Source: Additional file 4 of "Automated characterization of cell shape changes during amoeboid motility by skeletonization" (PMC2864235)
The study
The authors develop an automated image-analysis method that segments moving cells, reduces each cell shape to a skeleton of connected lines, and compares successive frames to detect and track local protrusions and retractions (pseudopod activity). They apply it to movies of Dictyostelium cells.

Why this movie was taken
It belongs to the part that compares pseudopod activity with the location of fluorescent proteins. Developed cells of an AX3-based strain express GFP-myosin-II (green; a contractile motor) and mCherry-dynacortin (red; an actin cross-linking protein); the endogenous proteins are reported as depleted. The view is a single two-colour overlay from a dual-emission fluorescence microscope. A micropipette needle on the left releases the chemoattractant cAMP. White arrows are added by the analysis and mark detected protrusion and retraction activities. The printed clock runs from 0 to 660 s over 67 frames, about 10 s apart. Scale bar 5 µm.

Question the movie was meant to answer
Where are the two proteins around the cell edge over time, and how do their positions relate to where and when the edge protrudes or retracts?

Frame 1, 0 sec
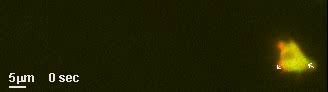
A single *Dictyostelium* cell, developed to the stage when these amoebae make cAMP receptors, is migrating in a gradient released by a micropipette whose needle is not visible here. From other work, cAMP receptors on the up-gradient side act through G proteins and Ras to promote branched actin growth, which pushes out pseudopods. Myosin-II filaments assemble mainly at the rear and flanks, where they pull on cortical actin, retract the tail and suppress stray protrusions (PMC2668753). Dynacortin cross-links actin, helps set cortical stiffness and tends to enrich at the leading edge (PMC2231340). With both proteins tagged, the movie can test whether each one's position around the edge matches where the edge advances or withdraws.

The cell is already polarised: it has a broad face toward the cAMP source and tapers to a tail behind. Dynacortin dominates along that front, most strongly at its two corners, which are probably competing pseudopods. Myosin-II is relatively richer along the rear half and one flank. The arrows, outward at one front corner and inward at the tail, must describe the coming 10 s, since no earlier frame exists; they show what the edge is about to do, not what it has done. Both proteins overlap through the cell body, so much of each is probably cytosolic, and the dimmer patch inside is probably a nucleus or vacuole that excludes them. One frame cannot show which corner will lead.

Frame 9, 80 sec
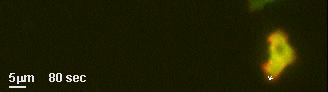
The cell pulls in its tail and splits its front into two pseudopods, so it now stretches across the gradient while moving only about 4 µm toward the needle. Retraction comes first: within about 40 s the pointed tail is drawn into a blunt, rounded rear that is relatively rich in myosin-II, consistent with contraction there. A faint dynacortin-containing strand briefly trails behind at 30 s, probably a retraction fibre or the last of the tail.

Both front corners then lengthen. Dynacortin caps the lower one by 50 s, as it pushes outward, and by 80 s marks both tips, with a concave edge between them. Neither pseudopod has won, probably because both sense similar cAMP. The overall balance of the two signals shifts between frames, so only contrasts within the cell are reliable. The dim round patch persists throughout, favouring a nucleus over a contractile vacuole, which would fill and empty. A second cell is entering nearby.

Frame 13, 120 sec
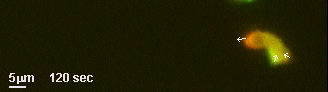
The cell settles the contest between its two pseudopods: the upper one becomes the sole front, while the lower one is dismantled and turned into the rear. In cells moving without cues, such Y-shaped splits, with one branch later retracted, are a minority of pseudopod splits (PMC2668753). Both branches still carry dynacortin at 90 s, but by 100 s the lower has lost the cap on its needle-facing side while the upper keeps its own and advances roughly 2 µm every 10 s toward the needle, consistent with actin assembly continuing there alone.

The losing tip exchanges its two proteins as it withdraws. It draws back about 1 µm by 100 s, when myosin-II there has already risen from about 0.6 to 0.85 of the cell's typical level, and a further 2 µm by 110 s, when myosin-II forms a distinct spot and dynacortin has dropped. Retraction and myosin-II therefore rise together at this sampling, so the frames cannot say which starts first; myosin-II probably drives the faster phase. The former tail corner also draws in without comparable enrichment, so strong myosin-II accumulation does not mark every retraction.

The probable nucleus follows into the new front, and the cell bends into an arc. Opposite protein enrichment at its two ends cannot be explained by overall signal drift.

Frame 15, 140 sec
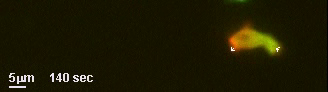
The cell now consolidates a single front-to-rear axis: its leading pseudopod advances about 4-5 µm toward the needle while the remnants of the losing pseudopod and old tail merge into one tapering rear. Most of the advance comes in the first 10 s, with dynacortin filling the blunt front. By 140 s progress slows and dynacortin narrows to a band at the leading edge, strongest toward the lower corner, where outward movement is marked. Actin assembly has probably shifted there.

A faint, dynacortin-rich bulge also appears on the upper flank beside the probable nucleus. It may be a new side pseudopod, partly out of focus, although the analysis marks no activity there.

Myosin-II, first concentrated at the losing tip, now extends along the rear third as that region draws in. Signal drift may exaggerate the spread, but the front-rear contrast remains. The extreme trailing edge stays relatively dynacortin-rich, so dynacortin is not exclusive to protrusions.

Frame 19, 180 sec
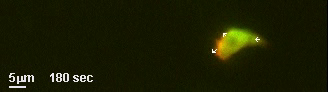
The cell broadens its front and hauls its rear after it: the front moves roughly 4 µm toward the needle and the tail about 5 µm, so the cell shortens slightly while keeping the axis set earlier. Dynacortin spreads from the lower corner: at 150 s outward movement is marked at both front corners, strongest below, and by 160 s a dynacortin band lines the whole leading face. This suggests actin assembly widened along one front rather than splitting it again. By 180 s the band is strongest along the lower half and the upper corner has little dynacortin enrichment. The outward mark there concerns the coming 10 s, so it does not show an edge advancing without dynacortin.

The upper-flank bulge never becomes a pseudopod. Instead, from about 160-170 s myosin-II is relatively enriched along that flank, behind the probable nucleus, where it could be suppressing side protrusions. The tail thins and draws in, yet its tip lacks strong myosin-II; contraction farther forward is probably pulling it in, although detachment or cortical tension could contribute.

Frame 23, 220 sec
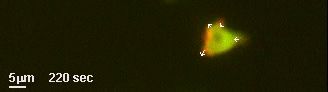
The cell widens its front by pushing out a second lobe at the upper front while shortening from behind: the tail moves about 5 µm toward the needle, the lower front corner only about 3 µm. At 190 s dynacortin wraps the rounded front, then by 200 s concentrates at the lower corner, leaving a moderate relative enrichment along the upper front edge. Within 10 s a broad, dynacortin-rich lobe fills this upper site, suggesting a burst of actin assembly. Some dynacortin was there before the edge moved and more is present once it has, so enrichment and advance are not separable in time here.

By 220 s the two corners are joined by a nearly straight, dynacortin-lined face. A small dynacortin-rich projection has also extended about 1 µm from the back of the upper lobe, without obvious myosin-II; the inward mark on it says it is about to withdraw.

Myosin-II, earlier richest along the upper flank, now occupies the rear half more evenly. The lobe arose just ahead of the myosin-rich flank, consistent with myosin-II restricting where protrusions form, though not proof.

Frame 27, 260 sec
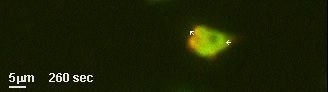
The cell briefly splits its broad front into two lobes, then rebuilds a single rounded front that advances about 4 µm while the tail follows by a similar distance. By 230 s the lower lobe has moved forward about 2 µm and the upper about 1 µm, while the middle of the once-straight face gains little, so a concavity opens between two dynacortin-rich lobes. Actin assembly probably continued locally on either side while the middle stalled. The upper lobe hardly advances between 230 and 240 s but keeps its dynacortin, and moves out again by 250 s; a retained cross-linked network may let a lobe resume growth.

At 250 s the lobes curve toward each other around a dim gap, which is gone by 260 s. Most likely cytoplasm filled the cleft; a macropinocytic cup is possible, but no internalised vesicle is evident.

The lower corner stops advancing with dynacortin still rich at 250 s, then recedes. By 260 s its dynacortin excess has gone and myosin-II has risen only to about the level of the cell body, beside a small dynacortin-rich remnant. The stalled corner thus holds dynacortin until it recedes, and no sharp myosin-II spot marks this loss.

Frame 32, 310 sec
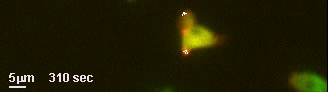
The cell swings its protrusive activity to the lower front corner, then sends out a second pseudopod from the upper one, so it again spans the gradient. Dynacortin shifts from the upper corner at 270 s to a band along the lower front at 280 s, then caps the lower corner as it lengthens by 300 s.

The upper pseudopod extends about 2-3 µm between 290 and 300 s, then widens while slowing. It starts without a strong dynacortin cap: it is dim in both proteins, though its dynacortin is still high relative to its myosin-II. By 310 s the brightest patch lies near its base, not its tip. Fast extension therefore need not follow strong local accumulation; new actin may precede cross-linker, though a thin or out-of-focus tip would also look dim.

The lower tip stops lengthening between 300 and 310 s yet keeps its dynacortin, without clear myosin-II, possibly an early stage of losing the contest. The lower-flank remnant had vanished by 280 s, leaving a myosin-II-rich flank. A neighbouring cell entering the field independently shows a dynacortin-rich front and myosin-II-rich body.

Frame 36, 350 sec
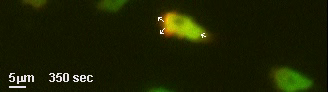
The cell resolves its split by building a new front between the two pseudopods and absorbing both. The dynacortin patch seen at the base of the upper pseudopod at 310 s proves informative: by 320 s a dynacortin-rich lobe projects from there toward the needle and is marked strongly outward. Here enrichment came before visible protrusion, suggesting the patch was an actin network already assembling, so the cross-linker need not lag extension.

The lower pseudopod withdraws about 1 µm by 320 s with dynacortin still at its tip and no clear myosin-II there. At 330 s it is gone, a further 2 µm in 10 s, and a myosin-II spot marks the flank where it merged. The spot stands out despite weaker overall myosin-II signal; in this pseudopod slow withdrawal began before obvious enrichment, and the spot came with the fast phase. The probable nucleus has moved into the upper pseudopod by 320 s, and that pseudopod then shortens into a bulge around it without such a spot.

By 350 s myosin-II dominates the rear, which is drawn in about 3 µm, mostly after 320 s. Dynacortin lines a broadening front, with both corners marked outward.

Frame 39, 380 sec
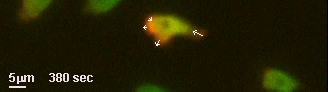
The cell splits its broadened front again: one side keeps climbing the gradient while the lower corner grows into a side pseudopod. The leading face advances about 4-5 µm toward the needle, slowing from roughly 2 to 1 µm per 10 s, as the lower corner extends about 3 µm sideways. Dynacortin lines the whole face at 360 s; by 380 s it is strongest on the leading lobe and more diffuse in the lower one, with a concave edge between them. Actin assembly has probably separated into two unequal sites. The upper corner, still dynacortin-rich at 380 s, has advanced up to then but is marked to withdraw next, so enrichment at one moment does not guarantee continued advance.

Myosin-II remains relatively rich in the rear body, although the overall signal drifts toward dynacortin. From 370 to 380 s the rear narrows into a thin, dynacortin-rich tail whose tip barely moves, probably because it is still attached while the body pulls away. The long inward mark on it at 380 s signals retraction about to happen.

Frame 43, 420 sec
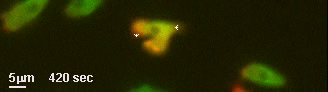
The cell keeps both pseudopods and turns the lower one from sideways growth toward the needle, so it now climbs with two fronts separated by a deep cleft. The leading lobe advances about 4 µm at a roughly steady 1 µm per 10 s, its front remaining dynacortin-rich.

The lower pseudopod first lengthens sideways. At 400 s dynacortin marks its tip while a small projection emerges on its needle-facing side, where the edge is marked to move strongly outward. By 410 s the old tip has lost most of its enrichment and the grown projection carries it; by 420 s two dynacortin-rich patches line a broader needle-facing edge. Actin assembly has probably moved around the pseudopod toward higher cAMP, steering an existing extension rather than starting another.

The thin tail draws in about 6 µm, at roughly 2 µm per 10 s until 400 s and then more slowly, suggesting its attachment released. Myosin-II is relatively rich in the upper flank and rear body but not the tail tip, consistent with pulling from farther forward.

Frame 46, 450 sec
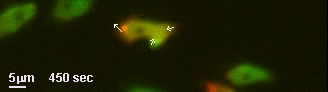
The cell ends its two-front climb by dismantling the lower pseudopod, so its turn toward the needle at 420 s proves short-lived. The two dynacortin patches there give way to one at the tip by 430 s. By 440 s the tip has narrowed to a point with weaker dynacortin and no myosin-II enrichment, but it has not yet drawn back. Over the next 10 s it withdraws about 2 µm and becomes a blunt stump whose myosin-II reaches nearly twice the cell's typical level as dynacortin drops further. As at 100-110 s, fast withdrawal and myosin-II arrive together within one frame interval, while dynacortin begins to weaken earlier. Probably the protrusive network decays, then myosin-II assembles and tightens the cortex as the tip pulls in.

The winning lobe advances about 4 µm, mostly after 430 s. Its dynacortin moves from the lower corner to the whole face, then to a small upper-front patch beside a strong outward arrow, so actin assembly probably shifts along the edge. Opposite enrichment at the two ends rules out overall signal drift. The tail follows by about 2 µm without a comparable myosin-II spot.

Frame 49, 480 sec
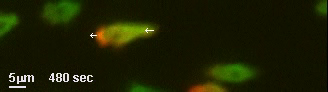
The cell completes the collapse of its losing pseudopod and runs toward the needle with a single front, advancing about 7 µm, against about 4 µm in the previous 30 s. The stump shrinks to a bulge by 460 s and has merged into a smooth, tapering rear by 480 s. Removing the competing site probably leaves more actin machinery and traction for one front, although the link is only temporal.

Dynacortin's small upper-front patch becomes a crescent by 460 s, as the front makes its largest step, about 3 µm. From 460 to 470 s the front moves out lower on the face, and dynacortin becomes strong there in the same 10 s; by 480 s it bands the face down to the lower corner. Cross-linker and new actin probably assembled there together, within what this sampling resolves.

The stump's myosin-II, relative to the rest of the cell, is still high at 460 s although the overall balance has swung toward dynacortin, and is lost as a distinct spot by 470 s, when the bulge is nearly absorbed. By 480 s myosin-II is richest along the upper rear flank. The tail draws in 5-6 µm, fastest after 470 s, consistent with contraction ahead of its tip.

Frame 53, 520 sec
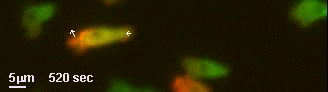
The cell keeps one main axis and glides toward the needle, front advancing about 8 µm and tail about 7 µm, so protrusion and retraction remain coupled. Its front is remodelled as it moves: dynacortin marks a narrow tip at 490 s, fills a broad, blunt front at 500 s and thins to a rim by 510 s, when a faint wisp appears below. By 520 s a dim, dynacortin-rich lobe projects about 3 µm from the lower front, while the former rim stays bright at its base. The lobe holds about half the cell's typical myosin-II but near-typical dynacortin. Actin assembly has probably broken out ahead of an older cross-linked network, although a thin lobe would also contain little cytosolic myosin-II; a bleb is less likely given the dynacortin filling it.

Myosin-II spreads through the body rather than the earlier upper flank, while the retracting tail tip stays dynacortin-rich.

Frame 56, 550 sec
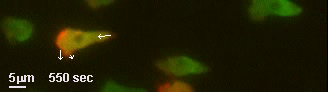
The cell now contracts faster than it extends: its tail draws in about 6 µm, accelerating each step, while its front gains only about 3.5-4 µm. The body therefore shortens and tapers, and the probable nucleus moves about 5 µm toward the needle, closing on the leading edge. Rear contraction is probably driving cytoplasm forward into the slower front, which broadens.

There, actin assembly probably shifts between sites. The lobe seen at 520 s fills with body contents by 530 s as dynacortin concentrates at the upper corner. By 540 s dynacortin also marks a narrow forward tip and a lower projection. By 550 s the cleft between tip and upper corner has filled, leaving one rounded front with a dynacortin crescent. The lower projection is absorbed without a clear myosin-II spot, while a new dynacortin-rich corner appears ahead of it.

Myosin-II is relatively rich in the tapering rear, but the tail's extreme tip remains dynacortin-rich, again favouring contraction ahead of it.

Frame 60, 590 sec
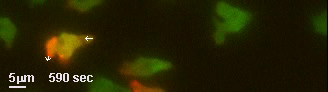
The cell narrows its protrusive activity from several sites to one, and a dynacortin-dense lobe forms at the front centre while the body shortens behind it. At 560 s dynacortin forms separate patches at the upper corner, leading edge and newly extended lower corner. By 580 s both corners have largely lost theirs, and the central patch remains on a small projection. By 590 s this has broadened sideways into a lobe, marked off from the body by a cleft below and a notch above, with the probable nucleus at its neck. Unlike the thin lobe at 520 s, it is already filled: myosin-II there is about 70-80% of the cell's typical level, while dynacortin exceeds it through the lobe's whole depth. Local actin assembly probably adds a deep cross-linked network to a region that cytosol already occupies.

The lower corner stalls rather than collapsing, shows no clear myosin-II spot and has regained faint dynacortin by 590 s; losing enrichment need not commit a site to retraction.

The tail draws in about 5 µm, mostly before 570 s, while the front gains only about 3 µm, also slowing. Myosin-II stays spread through the body, so rear contraction is probable but not locally resolved.

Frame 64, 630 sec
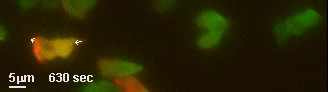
The cell turns the lobe seen at 590 s into the base of one broad front that advances about 4 µm toward the needle, in uneven steps that are largest after 610 s. By 600 s dynacortin no longer fills the lobe but rims its leading and lower edges, while the lobe's myosin-II hardly changes. The deep cross-linked network has therefore probably thinned to a cortical layer by disassembling, rather than being diluted by a rush of cytoplasm; the probable nucleus moves into the lobe over the following frames.

At 610 s dynacortin is concentrated low on the leading edge. The upper front then extends, and by 620 s dynacortin marks it too; enrichment and advance arrive within the same 10 s. By 630 s dynacortin forms a continuous band along the face, so actin assembly has probably spread between the two sites.

A small dynacortin-rich projection on the upper flank is gone by 630 s. The older lower corner, which had stalled, now withdraws and its cleft shallows. Neither shows a clear myosin-II spot. The tail draws in about 3-4 µm, close to half of it by 600 s. The cell shortens by about 1 µm to 610 s, then recovers to about its starting length as the front speeds up, so protrusion and retraction nearly balance overall.

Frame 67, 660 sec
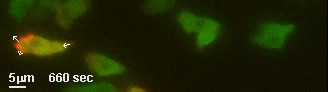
The cell narrows its broad front into one leading lobe and speeds up, advancing about 5-6 µm toward the needle while the tail follows by roughly 3 µm in uneven steps. Dynacortin leaves the continuous band: by 640 s it concentrates where the new lobe projects, probably because actin assembly has focused there. By 660 s it has separated into a patch at the tip and another along the upper shoulder, which is marked outward, so assembly may be shifting again.

The losing lower corner draws in about 2 µm, leaving a dynacortin patch on the flank at 650 s. That patch barely moves along the cell's path as the front passes it, then fades, suggesting a cross-linked remnant disassembling in place. No distinct myosin-II spot marks it.

Myosin-II remains relatively rich in the tapering rear. Overall, dynacortin follows protrusive sites closely but not exclusively; myosin-II favours the rear, with sharp spots marking only some retractions.

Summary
A developed *Dictyostelium* cell climbs a cAMP gradient by repeatedly making, selecting and dismantling pseudopods while hauling in its rear. Its front travels roughly 77 µm in 660 s, about 7 µm/min. From other work, cAMP signalling promotes actin assembly up-gradient, while myosin-II contracts the rear and flanks. Here dynacortin gathers at the front and myosin-II is relatively richer in the rear body.

The front splits by 80 s, and the lower pseudopod is lost by 120 s, becoming part of the rear. After one axis consolidates (140–220 s), new splits arise near 230, 300 and 380 s. They end by refilling the cleft (260 s), building a new front between the branches (320–350 s), or withdrawing the lower branch (430–460 s). The cell then keeps one main axis to 660 s, though dynacortin keeps shifting along its front. Protrusion and retraction alternate in dominance: tail and front advance nearly together by 520 s, the body shortens by 550 and 590 s, length is roughly steady to 630 s, and the cell lengthens again by 660 s.

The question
Partly answered. Dynacortin is enriched along most advancing edges (160, 350, 480, 630 s), but it also persists at a stalled corner (250 s), a slowly withdrawing tip (310–320 s) and the tail tip, and one fast pseudopod starts dim in it (300 s). It may precede extension (310–320 s) or accompany it (470, 620 s); no clear case follows it. Myosin-II favours the rear and flanks. Sharp spots accompany only some pseudopod retractions (110, 330, 450 s), each during a fast withdrawal of about 2 µm in 10 s, as dynacortin falls. At 310–320 s slow withdrawal began without one; at 100 and 450 s myosin-II rose in the same interval as withdrawal.

Each arrow marks movement over the coming 10 s, so protein position at an arrow precedes the movement it describes. Timing is limited by 10 s sampling and drifting colour balance. One analysed cell, without perturbation, shows association rather than cause.

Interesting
1. Two front lobes differ. At 520 s a dim lobe holds about half the cell's typical myosin-II with near-typical dynacortin, then fills within 10 s. At 590 s a lobe is dense in dynacortin with 70–80% of typical myosin-II, and the dynacortin thins to a rim by 600 s. New lobes may start as thin actin-filled sheets or as deep networks that soon disassemble. Fairly sure of the difference; thinness or focus could explain the first. Test with confocal imaging of F-actin and a volume marker.

2. Some losing pseudopods gain myosin-II spots during fast withdrawal (110, 330, 450 s), whereas others disappear more slowly without one (530–550, 640–660 s). Retraction may occur by active contraction or by network disassembly and cortical tension. Moderately sure of the difference, less of the mechanism. Test with faster TIRF imaging, myosin-II assembly mutants and local inhibition.

3. The retracting tail tip is usually dynacortin-rich and myosin-poor. Its dynacortin-to-myosin ratio is typically about 1.3 times that of the rear body, against about 1.1 for equally dim rear edges. Dynacortin may stiffen a passive, attached tip that contraction farther forward pulls in. The pattern recurs from 120 to 660 s and exceeds a general edge bias, but a thin tip has much cortex and little cytosol; the role is speculative. Test with volume-normalised imaging, adhesion and traction measurements, and dynacortin-depleted cells.

